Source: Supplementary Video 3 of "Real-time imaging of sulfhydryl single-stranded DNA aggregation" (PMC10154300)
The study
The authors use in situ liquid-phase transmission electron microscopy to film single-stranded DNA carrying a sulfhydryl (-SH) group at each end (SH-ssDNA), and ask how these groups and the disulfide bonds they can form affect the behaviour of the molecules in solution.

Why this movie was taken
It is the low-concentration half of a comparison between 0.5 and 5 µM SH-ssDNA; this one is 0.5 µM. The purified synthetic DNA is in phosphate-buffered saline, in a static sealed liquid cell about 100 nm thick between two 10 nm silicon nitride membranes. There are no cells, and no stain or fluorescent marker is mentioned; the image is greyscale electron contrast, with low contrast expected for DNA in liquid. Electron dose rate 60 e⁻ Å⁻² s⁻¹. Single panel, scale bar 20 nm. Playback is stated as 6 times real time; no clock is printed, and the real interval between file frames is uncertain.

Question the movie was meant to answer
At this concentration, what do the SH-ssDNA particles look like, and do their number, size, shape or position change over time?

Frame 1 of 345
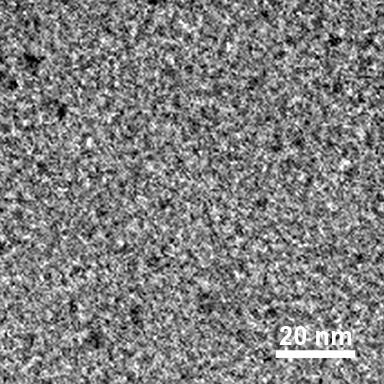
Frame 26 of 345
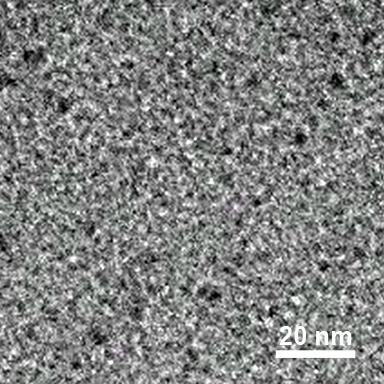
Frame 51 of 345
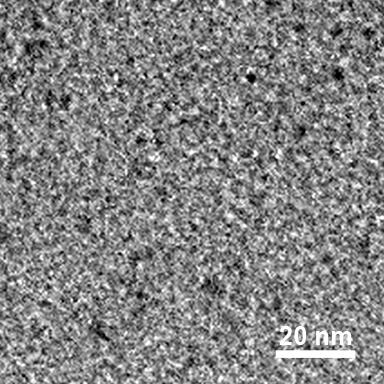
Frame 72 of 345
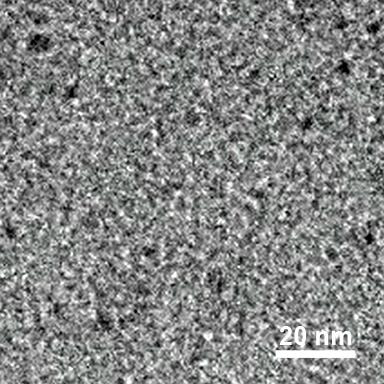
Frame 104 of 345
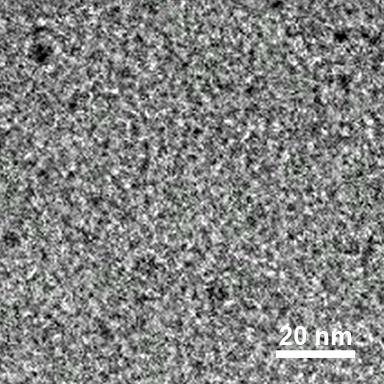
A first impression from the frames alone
Two particle populations slide past each other by about 13 nm, almost along one axis, giving depth information in a single projection. Seen in frames: each set keeps its own internal spacing while the sets slide past each other by about 5 nm by frame 126 and 13 nm by the end, mostly along the vertical axis of the image. Inference: the sets sit on the two silicon nitride membranes. If the gap is really about 100 nm, simple tilt would need roughly 7 degrees, which is large for a static cell, so shear or bulging of the windows, or an adsorbed film creeping over one surface, deserves consideration. This matters for the paper's question because unsorted particles from two depths would give false encounters, false mergers and false diffusion.

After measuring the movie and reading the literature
DNA particles ride two sliding surfaces
In this one low-concentration movie the lasting dark spots and the background grain move as two sheets, probably the two windows of the liquid cell, that slide past each other by about 13 nm, so spots that seem to meet can lie at different depths.

The tests that would identify the sheets (known tilt, focal series, buffer-only cell) cannot be run on these files. What follows establishes two moving sheets, not their identity.

At 0.5 uM the paper asks whether thiol-ended DNA moves and aggregates in liquid. Before motion can be read, one must know which spots share a depth. After alignment, block averages correlate at one displacement for short lags and two for long lags; the peaks separate linearly to 42 px (10.7 nm) at lag 276. Tracking gives 12.7 nm over the movie, steady while the shared drift reverses. Four of four tiles agree to within 1-2 px, though the weaker sheet is faint there. Both sheets follow the jump at frame 205, so neither belongs to the camera. Real-time speed is uncertain: about 0.04 nm/s at one frame per second, nearer 0.2 nm/s if Fig. 3a's 60 s panel is near frame 300 (by eye).

Masking the dark spots leaves grain that still shows both translations. Whole surfaces therefore seem to slide. The simplest identity is the two silicon nitride windows; residue, deposited film or unmasked dim particles remain possible. Video 7 shows the same splitting, with vectors that add up and a turning direction. The path here curves too, against the first reader's single axis and against simple tilt of about 7 degrees. Lateral chip creep fits best, but bulging and film creep are not excluded. The effect is seen in 2 of 6 movies examined; the other four cannot decide.

Of spots detected in the first third, 14 of 19 are refound on their own sheet in the last third; backwards, 18 of 26 (chance 6-8%). The 5 and 8 misses, nearly all on the weaker sheet, may be noise or real loss, arrival or motion. The 20 spots chosen on the whole-movie average keep their place to about 0.5 nm rms per axis, but that selection favours immobility. So most lasting spots here are surface-bound. This is in tension with the statement that molecules move freely, for these spots only. At 5 uM the correlation peak broadens with lag, consistent with real motion there.

The passages read report no second plane; Fig. 3 pools all spots. A crossing between sheets can mimic an encounter, but I did not show that any published merger is one.

Nearest work opened, PMC3502471, already describes window attachment and overlapping particles in different planes. What is left as new is the collective two-sheet sliding: a property of the cell, not of DNA, useful as a caution and as a way to sort spots by surface.

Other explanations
(1) Tilt, about 12%: 12.7 nm over 100 nm needs about 7.3 degrees. Disfavoured by curved paths here and in Video 7, and by independence from drift. Scale gradients were zero within errors but too imprecise to exclude it.
(2) Window bulging, about 8%: uniformity over a 97 nm field excludes it only weakly.
(3) Film creeping on one surface, about 10%: would have to be rigid across the field. Not excluded.
(4) Contamination on outer vacuum faces: compatible with two sheets; motion says nothing about what the spots are.
(5) Camera pattern or alignment artefact: rejected, both sheets share the 13 px jump.
(6) Free Brownian particles: rejected for refound spots (14/19 forward), not for the 5/19 lost or for transient spots.

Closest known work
Nearest: PMC3502471 (opened, passages). Gold particles in a two-window SiN wet cell are fixed at or slowed by the window, and shrinking overlap is read as two particles in different planes moving apart. New here: two collective rigid translations measured over the field, shared by the background grain.
PMC12954370 (opened, passages): direction-dependent droplet motion attributed partly to bulging of top and bottom SiN membranes. Differs: no two-sheet sliding.
PMC13235647 (abstract opening only): anomalous nanorod diffusion near SiN. Differs: no two-window motion.
Parallax between windows for thickness measurement is recalled from memory, not located in the searches.

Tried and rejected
Camera pattern: rejected (shared jump). Splices: one exact duplicate frame only. Third moving population: none clear. Gradient within a sheet: none beyond error. Video 3 duplicating the Video 1 field, or Video 4 the Video 2 field: no match above an unrelated pair, but without a positive control. Published fall in count (35 to 15) as particle loss: neither reproduced nor refuted; 14/19 early spots persist, 5/19 do not.

